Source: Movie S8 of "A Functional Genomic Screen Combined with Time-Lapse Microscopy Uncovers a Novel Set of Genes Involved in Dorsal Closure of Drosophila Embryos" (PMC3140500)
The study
The authors inject double-stranded RNAs into Drosophila embryos to silence genes one by one, and film dorsal closure, in which two epithelial sheets meet at the dorsal midline. They then study one gene, pebble (pbl), in more detail. It encodes a guanine nucleotide exchange factor for Rho-family GTPases, already known for its role in cytokinesis.

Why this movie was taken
To compare the head region of living embryos of two genotypes around the time of head involution, a morphogenetic process that occurs simultaneously with dorsal closure. Left column: wild-type control. Right column: homozygous pbl3 mutant (strong hypomorphic allele). Both express arm:GFP (Armadillo, the fly beta-catenin), which outlines cells, shown in grey. Dorsal view; anterior is probably left. Top: overview with a white box. Bottom: enlargement of the boxed region. Confocal time-lapse; printed clocks start at 0 min in both and end at 213 min (left) and 260 min (right). Scale bars are unlabelled in the movie, probably 50 µm as in the matching figure.

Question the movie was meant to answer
How do cells in the head region and neighbouring dorsal epithelium move and change shape over time in each genotype?

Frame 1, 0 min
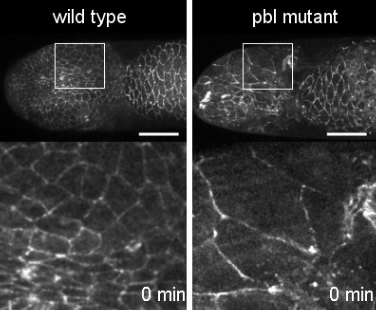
The epithelium covering the fly head is joined by adherens junctions, where Armadillo links E-cadherin to actin, so arm:GFP traces cell borders. During head involution this sheet moves and folds so that the head's anterior tissues are drawn inside, while behind it the flank epidermis closes over the amnioserosa, probably the lattice of large cells posterior to the head in both embryos. Pebble, the fly Ect2, activates Rho1 to build the cytokinetic ring. In earlier work, pbl mutants fail cytokinesis from the first divisions after cellularization, leaving fewer, larger, multinucleate cells. The movie tests whether such an epithelium can still move and reshape.

The wild-type head is already a continuous sheet of many small cells, polygonal laterally and narrow and crowded toward the midline. In the mutant, a few enormous cells span the same area, with long, faint, sometimes interrupted borders and Armadillo concentrated at some vertices. Failed division fits this, though nuclei are unlabelled. Mutant amnioserosa cells look much closer to normal, as expected for a tissue that stops dividing before zygotic Pebble is needed. The bright, pleated Armadillo at the back of the mutant head is probably folded or bunched epithelium. One frame shows no movement, and the two zero times may not be stage-matched.

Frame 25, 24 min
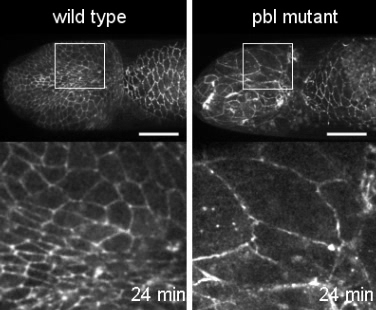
The wild-type head epithelium is sliding backward as a coherent sheet, the direction expected as head involution draws the head beneath the dorsal fold. Two Armadillo-rich marks near the midline travel steadily toward the amnioserosa, the more anterior one farther, about 20–25 µm if the bar is 50 µm. The tissue is therefore being compressed or sheared, not simply carried along. Narrow cells elongated along the head–trunk axis now fill more of the medial enlargement, partly because they have moved in, while lateral cells stay polygonal.

The mutant's giant cells also shift backward, but only about 5–10 µm, so failed division has not abolished movement. One giant cell keeps its outline and its bright posterior corner, with no clear neighbour exchange; its kinked short junction suggests uneven tension. Borders that were interrupted at 0 min now look continuous, probably through focus rather than new adhesion. The mutant amnioserosa tapers anteriorly and its visible cells shrink, suggesting contraction, though tissue curvature or stage could contribute.

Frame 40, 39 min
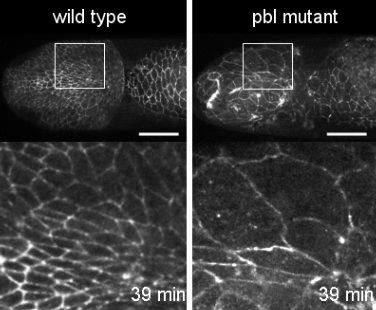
The mutant head sheet is still moving backward, and a contact between two of its giant cells is loaded unevenly. The Armadillo border that ends at the bright posterior corner bows outward from about 34 min. Its anterior end fades at 36 min, reaches its vertex again at 37–38, and at 39 min looks free once more. The whole mutant view also shifts abruptly between 38 and 39 min. An on–off gap of this kind fits brief slackening of the junction or a dip out of focus better than disassembly, and the cell keeps its outline. The lateral border runs more smoothly into the formerly kinked short junction, so the balance of tension at that vertex has probably changed. The giant cell's anterior-medial vertex moves about 10 µm backward, its posterior corner only 3–4 µm, so the cell's medial side is being shortened.

The wild-type sheet absorbs similar movement without visible gaps: a medial mark advances about 9 µm, and narrow elongated cells now extend farther laterally. Many small junctions probably spread the strain.

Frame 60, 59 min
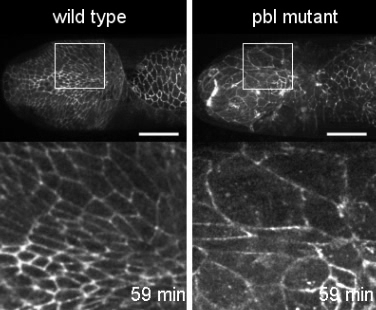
The mutant giant cells are keeping their junctions while they deform. By 42 min, the Armadillo border whose anterior end looked free at 39 runs unbroken to the bright posterior corner, straight as if under tension. It later fades in stretches but is still traceable at 59, so a lasting break or cell fusion is unlikely.

Backward movement in the mutant is now uneven. Both ends of this contact move laterally by about 11–12 µm, but only the anterior end also moves backward, by about 5 µm, so the contact shortens. Medial tissue moves laterally too, bringing rounder, smaller cells with strong Armadillo beside the giants. Bright marks near the midline, farther forward, shift laterally by only 1–3 µm, so rolling of the whole embryo probably explains little of this; crowding from the midline is more likely. Behind the head, the front end of the mutant amnioserosa recedes by several micrometres, an early sign of closure.

The wild-type sheet stays gap-free, and its lateral cells lie more obliquely, lengthened toward the posterior midline. Its amnioserosa tapers more sharply behind the head, consistent with ongoing closure.

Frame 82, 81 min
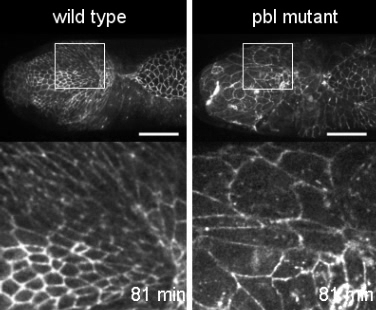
The wild-type head sheet is being drawn toward a narrowing gap between the flanks. Rounder, Armadillo-rich midline cells move about 4–6 µm backward, while lateral cells stretch into slender files converging on the posterior midline. Behind the head, the amnioserosa's front end thins into a bright neck by about 71–77 min, as expected if the flank edges are meeting there. The head's rear boundary, nearly still until about 65 min, then starts to move forward: slowly at first, and by about 10 µm between 77 and 81 min, when differently oriented cells enter behind it. The dorsal fold is probably beginning its advance over the head.

In the mutant, the giant cell just in front of the short junction shortens instead of stretching. Its anterior border moves back about 6 µm while its posterior border, that junction, barely moves, so its outline shrinks and rounds, probably because its posterior neighbours resist. Its junctions persist. Medially, small Armadillo-rich cells become tightly packed, suggesting compression or apical contraction. Long, thin cells still run beside the giant, so one sheet mixes strikingly different shape changes.

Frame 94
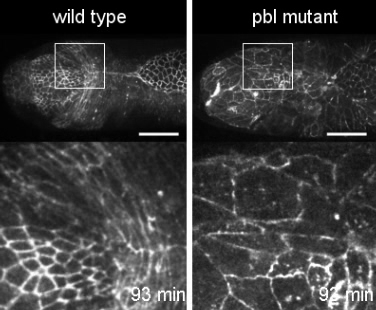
The wild-type dorsal fold now advances across the midline and over the head, a key step of head involution. A sheet of slender, transversely stretched cells enters from behind. By 89–91 min its two sides meet along an Armadillo-rich seam, and its front edge moves forward roughly 25 µm between 81 and 93 min. The rounded midline head cells barely move, while those nearest the fold disappear, probably beneath it; one focal view cannot show depth. Behind it, the bright neck has narrowed to a fine line, as expected where opposing flanks have joined.

No comparable front or seam crosses the mutant head. The giant cell stays in place and its curved anterior border straightens, suggesting altered tension balance, while the small medial cells remain crowded. Fold formation may be delayed or failing, and stage mismatch remains possible. Closure behind the head is nevertheless under way: the mutant amnioserosa's front end narrows and recedes by about 5 µm, with elongated flank cells pointing toward it.

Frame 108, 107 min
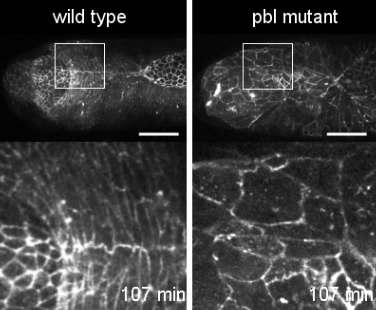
The wild-type dorsal fold keeps advancing, covering roughly 18 µm more of the head in 14 min while the rounded midline cells stay nearly still and vanish beneath its edge. An Armadillo-rich mark within the fold travels about 28 µm, catching up with that edge, so its cells are being compressed there or perhaps rolling under it. Their long borders swing from oblique to nearly perpendicular to the midline. The seam first zigzags, then straightens in places as it lengthens, consistent with matching and tightening of opposed cells. The amnioserosa's front end also recedes about 8 µm, as expected if zippering continues behind.

The mutant head still forms no comparable fold. Its giant cell stays in place with continuous junctions and slightly bent borders. Farther back, however, elongated epidermal cells now fan out from a pinched point at the amnioserosa's anterior end. Flank convergence therefore probably proceeds despite the missing fold, making a simple general delay less convincing, though not excluded.

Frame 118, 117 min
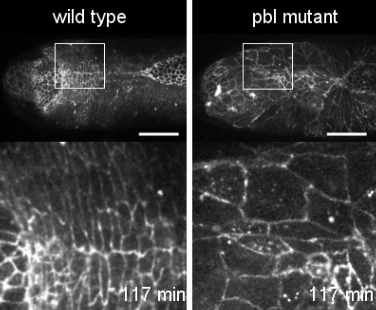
The wild-type dorsal fold keeps advancing over the head, its front edge moving about 11 µm in 10 min, only slightly slower than before. More rounded midline cells disappear at that edge, consistent with continued covering. An Armadillo-rich mark within the fold now moves about as far as the edge, so these cells are being carried forward together. Cells flanking the seam show clearer borders and line up in transverse rows with jagged lateral ends. Just behind the edge, a fine mesh replaces the seam's clean front end; this may be crowded fold cells or head cells seen through the fold.

The mutant still forms no fold. Its giant cell shifts back only 1–3 µm, yet its bent, irregular borders straighten into a more polygonal outline, probably reflecting rebalanced tension. Behind it, the flanks' meeting point moves about 8 µm backward and the visible amnioserosa narrows. Continued flank closure further weakens a simple general delay.

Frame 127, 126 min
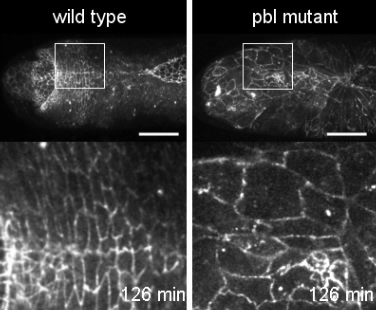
The wild-type dorsal fold is still sliding forward over the head but has slowed, its leading edge covering about 6–7 µm in 9 min, down from 11 µm in 10. A bright spot far lateral in the fold and junctions nearer the seam move about as far, so the fold travels as one sheet. The fine mesh behind the edge widens because its posterior limit barely moves while the edge advances; this favours nearly stationary head cells seen through the fold over crowded fold cells, though one plane cannot settle it. The amnioserosa's tip recedes roughly 5 µm, as expected from continued zippering.

The mutant still forms no fold. The giant cell's posterior border drifts 1–2 µm forward, so its slight backward shift has not continued. Nearer the midline, an Armadillo-rich border that caps a larger dark cell flattens and arches again within a few minutes, so its tension or pressure probably fluctuates. Behind this cell, two ring-shaped small cells stay separate but draw closer together under stronger Armadillo, consistent with local compression or apical contraction; this does not produce organised sheet movement.

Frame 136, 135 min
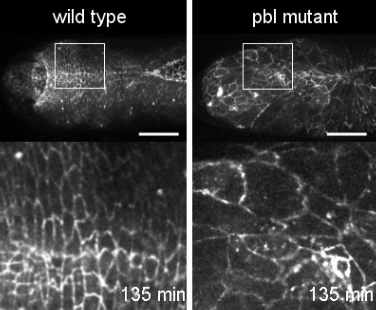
The wild-type dorsal fold is still advancing over the head, so the slowdown I noted at 126 min has not continued. A spot within the fold and junctions beside the seam move forward together, about 8–9 µm in 9 min, and the front edge advances at least as far. That edge has become a smooth arc framing a smaller patch of exposed head cells. It probably pulls taut as it advances, though whether an actomyosin cable does this cannot be seen. Along the seam, the straight Armadillo-rich line becomes scalloped and rounder cells appear, suggesting that tension along it eases as the joined cells repack. Behind, the amnioserosa's tip recedes again.

The mutant still forms no fold. The giant cell's posterior border bows outward while its junctions largely persist. The small medial cells shift several micrometres backward and crumple into a compact, Armadillo-dense knot, consistent with continued compression or apical contraction; folding or focus could exaggerate it. Behind the head, less amnioserosa is visible, so flank closure probably continues.

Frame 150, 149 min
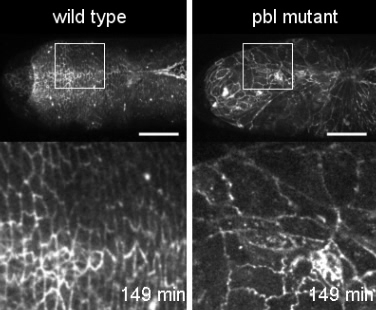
The wild-type dorsal fold is still sweeping forward as one sheet, and its leading edge is straightening. Seam cells and junctions lateral to them all move about 12–14 µm in 14 min, while the middle of the edge gains about 17 µm and its lateral parts clearly less. The lagging centre has therefore caught up, turning the arc into a nearly straight border with only the head's tip exposed. Tension along the edge would do this, though faster pushing at the midline could too. Along the seam, rounded cells give way to a zigzag in places, consistent with continued repacking, and the amnioserosa's tip recedes further.

The mutant still forms no fold, but different parts of its head now move in opposite directions. Bright Armadillo marks on the exposed midline slide about 5 µm backward after a long standstill. Farther lateral, the giant cell shifts forward by about 4–6 µm, and its posterior border loses its bulge and becomes patchy. The medial knot also moves forward and thickens into a denser mass of junctions. A straight Armadillo-rich junction links it to the lateral cells, probably under tension, while other neighbours have scalloped, slack-looking borders. Forces remain, but act unevenly.

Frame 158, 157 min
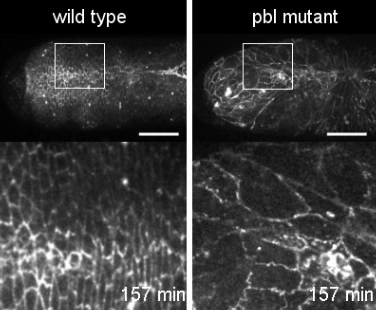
The wild-type dorsal fold is still moving forward over the head as one sheet. A spot in its lateral part and a round cell on the seam both advance about 7 µm in 8 min, while the leading edge gains 9–10 µm. The edge stays smooth and only a faint strip of head tip remains exposed. Along the seam, that round cell becomes a compact, closed ring, and slender transverse cells are carried in behind it, consistent with repacking of the joined flanks. The amnioserosa's front end recedes and narrows as zippering probably continues.

The mutant still forms no fold. Its giant cell's forward shift has reversed: its anterior border moves back about 3 µm and its posterior corner about 5 µm, and the patchy posterior border is continuous again. The medial knot also moves back about 3 µm and partly resolves into small rings, so these cells are probably tightly clustered rather than merged. The straight junction tethering them laterally fades, through slackening or focus. Bright marks on the exposed midline continue backward by nearly 4 µm, so lateral and medial head tissue now move the same way, opposite to the wild-type fold.

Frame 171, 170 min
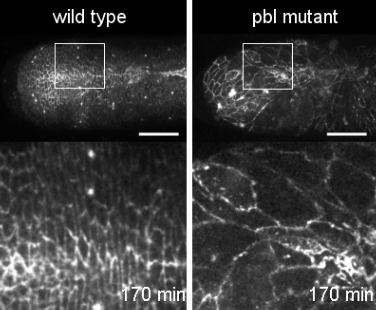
The wild-type dorsal fold has nearly covered the head. Its leading edge advances another 10 µm or so in 13 min, leaving little of the head tip exposed, and rounds to follow the anterior contour. Two spots in the fold move forward together by about 11–12 µm with almost fixed spacing, so this part still moves as a sheet without slowing. The ring-shaped seam cell travels with them, and a deep zigzag followed by a straight Armadillo-rich stretch takes its place, consistent with junctions along the seam being at different stages of repacking. The amnioserosa's front end recedes further.

The mutant still forms no fold, and its exposed head keeps sliding backward. The giant cell's anterior border moves about 5–6 µm and its posterior corner about 3–4 µm, so it shortens slightly as it goes. A large cell ahead follows, with a clearer Armadillo outline. The medial knot moves back about 4–5 µm and draws out into a tapered band, while a nearby large cell's border becomes a long arch leading toward it. The knot is probably pulling on its neighbours, although compression remains possible.

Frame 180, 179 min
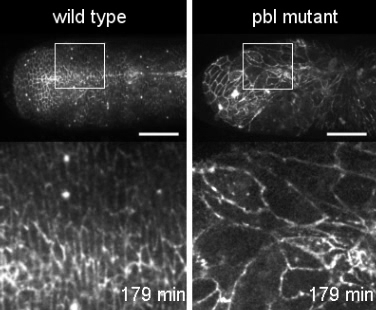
The wild-type dorsal fold is finishing its sweep over the head. Two spots in its lateral part advance about 8–9 µm in 9 min, and a cell nearer the seam moves slightly more. The leading contour gains only about 5 µm and flattens, so the tissue is probably crowding at the front or curving down around the head, out of view. Beside the seam, an oblique Armadillo-rich junction lengthens and straightens steadily, and the straight seam stretch bends and gains a side branch, consistent with continued repacking under uneven load.

The mutant still forms no fold. Its giant cell and the long arched border slide backward together by about 3 µm, while the medial knot moves about 4 µm and opens into small rings and clearer borders. Its cells therefore remain separate, and its slight lead fits pulling on the neighbours, though pushing from the front is also possible. The outline of the head front stays put while midline marks behind it move back 2–3 µm, so cells between them are stretching or being carried into view. Farther back the flank cells are fainter but still radiate from a meeting point, and no amnioserosa lattice is visible there, as expected if closure has passed this region.

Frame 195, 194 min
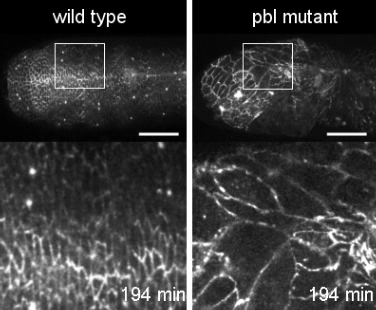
The wild-type dorsal fold is still carrying its sheet forward, now with a slight squeeze toward the midline. Two lateral spots advance steadily by about 12 µm in 15 min and also drift 2–3 µm medially, while the gap between them shrinks by 1–2 µm. The seam itself shifts about 1 µm the same way and spots on the other flank hardly drift sideways, so slight rolling contributes but the tissue also narrows as it rounds the head. The front contour gains about 8 µm, less than the spots, again suggesting that cells crowd or curve down there. Along the seam, the bent, branched stretch straightens and lengthens by about 192 min, so tension there probably rises again after easing.

The mutant still forms no fold. The large cell ahead of the first giant is being drawn out backward: its posterior corner moves about 4–6 µm, its anterior end about 3 µm, and its kinked posterior border smooths into an arc. The first giant shortens behind it, its own posterior corner moving only 1–2 µm, and the medial knot moves back 1 µm or less. Head cells are therefore probably being pushed against a resistant region, or the giant is contracting, rather than being towed by the knot. Farther back, epidermal cells still radiate from a tight meeting point but stay nearly still along the body axis, which also argues against towing.

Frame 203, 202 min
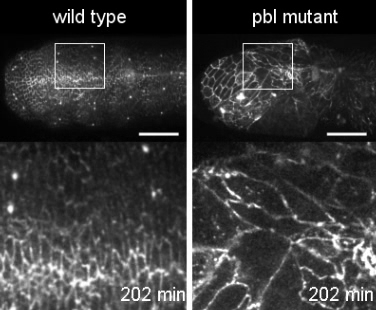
The wild-type dorsal fold keeps its steady pace over the head. The two lateral spots advance about 6 µm in 8 min and drift nearly 2 µm toward the midline, their spacing now almost fixed. The front contour gains only about 3 µm, so cells still crowd or curve down there. Along the seam, the straight Armadillo-rich stretch holds until about 199 min, then becomes a shorter, thicker zigzag, suggesting that tension eases again while the joined flanks crowd together.

The mutant still forms no fold. The large cell ahead of the first giant moves backward almost as a unit, by about 3–4 µm, so it has stopped being drawn out; its medial border becomes kinked and scalloped, as if slack. The large, dark cell medial to it shortens: its anterior border moves back about 5 µm while its posterior vertex stays nearly still, and the medial knot shifts only 1–2 µm. Near the midline, then, anterior tissue is probably pressing against a resistant region.

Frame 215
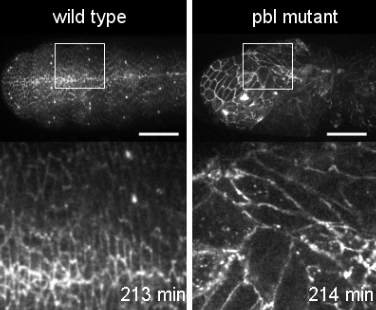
The wild-type dorsal fold is still carrying its sheet forward, with the head essentially covered. Two spots farther back in the lateral fold advance about 6–7 µm in 11 min, perhaps slightly slower than before, and drift nearly 2 µm toward the midline; the opposite flank drifts about 1–2 µm the same way, so slight rolling explains part of this. The front contour moves only about 3 µm, so the tissue still crowds or curves down ahead. Notches in the lateral outline travel forward with the sheet, probably segmental grooves. The seam forms an almost continuous Armadillo-rich line from the front into the trunk, consistent with joined flanks, though it remains uneven.

The mutant still forms no fold. Its large cell next to the dark cell is being drawn out again, so the pause I noted at 202 min was brief: its posterior corner moves about 5 µm backward, its anterior end 2–3 µm, and its kinked medial border smooths, as if retensioned. The dark cell keeps shortening, its anterior border advancing about 5 µm against a nearly fixed posterior vertex. Neighbours are thus stretched and compressed side by side. The medial knot's outlines become patchy and punctate, through junction remodelling or focus.

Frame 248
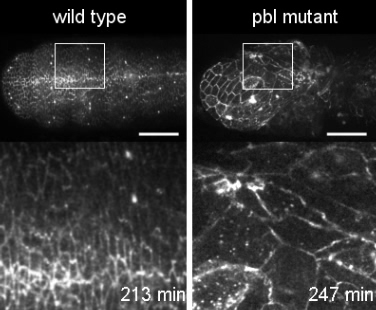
The wild-type recording has ended at 213 min, so its unchanged image does not mean that the tissue has stopped moving.

The mutant head still forms no fold, but its large cells now move backward together. The dark cell's anterior and posterior vertices both shift about 8 µm, mostly before 236 min, then stall. Its posterior side is therefore no longer fixed, and the shortening I described at 214 min has ended. All these cells also shift several micrometres medially, while another large, faintly outlined cell appears laterally. Bright patches across the midline drift the same way, so slight embryo rolling probably contributes.

Local shape changes are less easily explained by rolling. Armadillo-rich cells at the lateral front compact into small, bright rings by about 230 min, suggesting apical contraction or crowding. Near the midline, the border beside a punctate Armadillo patch bows into a smooth dome, probably under changing pressure or tension. Some lateral borders become patchy, through remodelling or focus. These cells can still reshape and move, but not as the advancing fold seen in wild type.

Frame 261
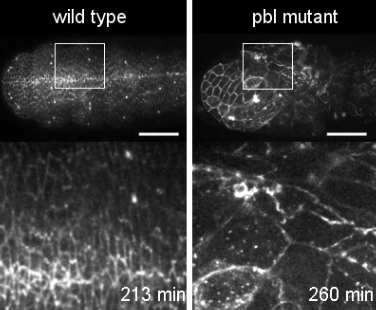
The mutant head ends the movie with no visible dorsal fold, but its tissue is still moving. The wild-type image remains the held 213 min frame and adds nothing new.

The compact lateral Armadillo-rich cells move steadily backward, about 5–6 µm, and slightly medially. The dark cell stays nearly still until about 256 min, then shifts only 2–4 µm. The border running from the small cells toward it goes from straight to kinked, as if slack, so the tissue between is probably being compressed. The dark cell drifts slightly laterally, if at all, so rolling explains less of this interval than I suggested at 247 min. One bright cell resolves into a clear ring, consistent with a constricted but still separate cell. The faint large lateral cell blurs, probably leaving focus.

Farther back, epidermal cells again converge on a point. The mutant can therefore deform and apparently draw its flanks together, but large cells moving unevenly never assemble the fold. Whether too few cells or lost Pebble signalling is responsible cannot be separated here.

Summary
The head epithelium is joined by Armadillo-containing junctions, which let pulling and pushing spread from cell to cell. In wild type, many small cells first slide backward as a gap-free sheet (0–59 min) and stretch toward the posterior midline (59–81). The dorsal fold starts forward by about 77–81 min, its two sides meet along a seam by 89–91, and it advances over nearly stationary rounded head cells. It has covered most of the head by 157–170 min and essentially all of it by 213. Behind it, the amnioserosa's front recedes, consistent with continued zippering.

The pbl mutant head starts with a few giant cells, as expected if divisions had failed earlier. They keep most of their junctions, but stretch, shorten, buckle and at times reverse, and no comparable fold appears by 260 min. Instead, the exposed midline tissue, nearly still from 39 to 126 min, slides steadily backward by about 35–40 µm until 260. Behind the head, the mutant amnioserosa's front already recedes in the first hour, by nearly 30 µm between 24 and 93 min, and flank cells fan around its tip by 107. Late flank tissue hardly moves forward. Force generation and adhesion therefore persist; probably their coordination into a forward-moving sheet is lost.

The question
Wild-type cells slide backward and lengthen. Slender, transversely stretched fold cells then move forward together, joining and repacking along the midline (0, 93, 135, 194 and 213 min). Mutant cells are far larger, and neighbours move and deform differently; small medial cells crowd into a knot, and the head stays exposed (0, 92, 135, 194 and 260 min). The movie answers clearly how visible movement differs, but only partly how individual cells behave: tissue enters and leaves the enlarged region, focus changes, and stages may not match. With one embryo per genotype, it cannot separate too few cells from direct loss of Pebble–Rho signalling.

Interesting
First, mutant flank cells radiate from a pinched point at 135 and 194 min, whereas wild-type flanks join along a line behind the head. In a companion movie of the same study (Movie S4), a mutant opening likewise shrinks to a puckered spot while the wild-type one zips into a line. Closure may bunch tissue when its cells are too few or its edge cable is uneven. Confidence in the pattern is good, in the cause moderate; myosin imaging and laser cuts could test it.

Second, the exposed mutant head front becomes an orderly polygonal lattice by 194 and 260 min. From 170 min its cells move back about 11–18 µm and a midline mark behind them about 24 µm, while the front outline stays put. The lattice is therefore probably stretched, with some cells drawn into view from the tip. Confidence is moderate; track cells with membrane and nuclear markers, and block division by another route, such as string mutation, to separate cell number from Pebble loss.

Third, the wild-type seam alternates between zigzag and straight stretches (135, 194 and 213 min), suggesting fluctuating tension while joined cells repack. The changes are fairly clear, but the cause is uncertain; myosin imaging with local junction ablation would test it.

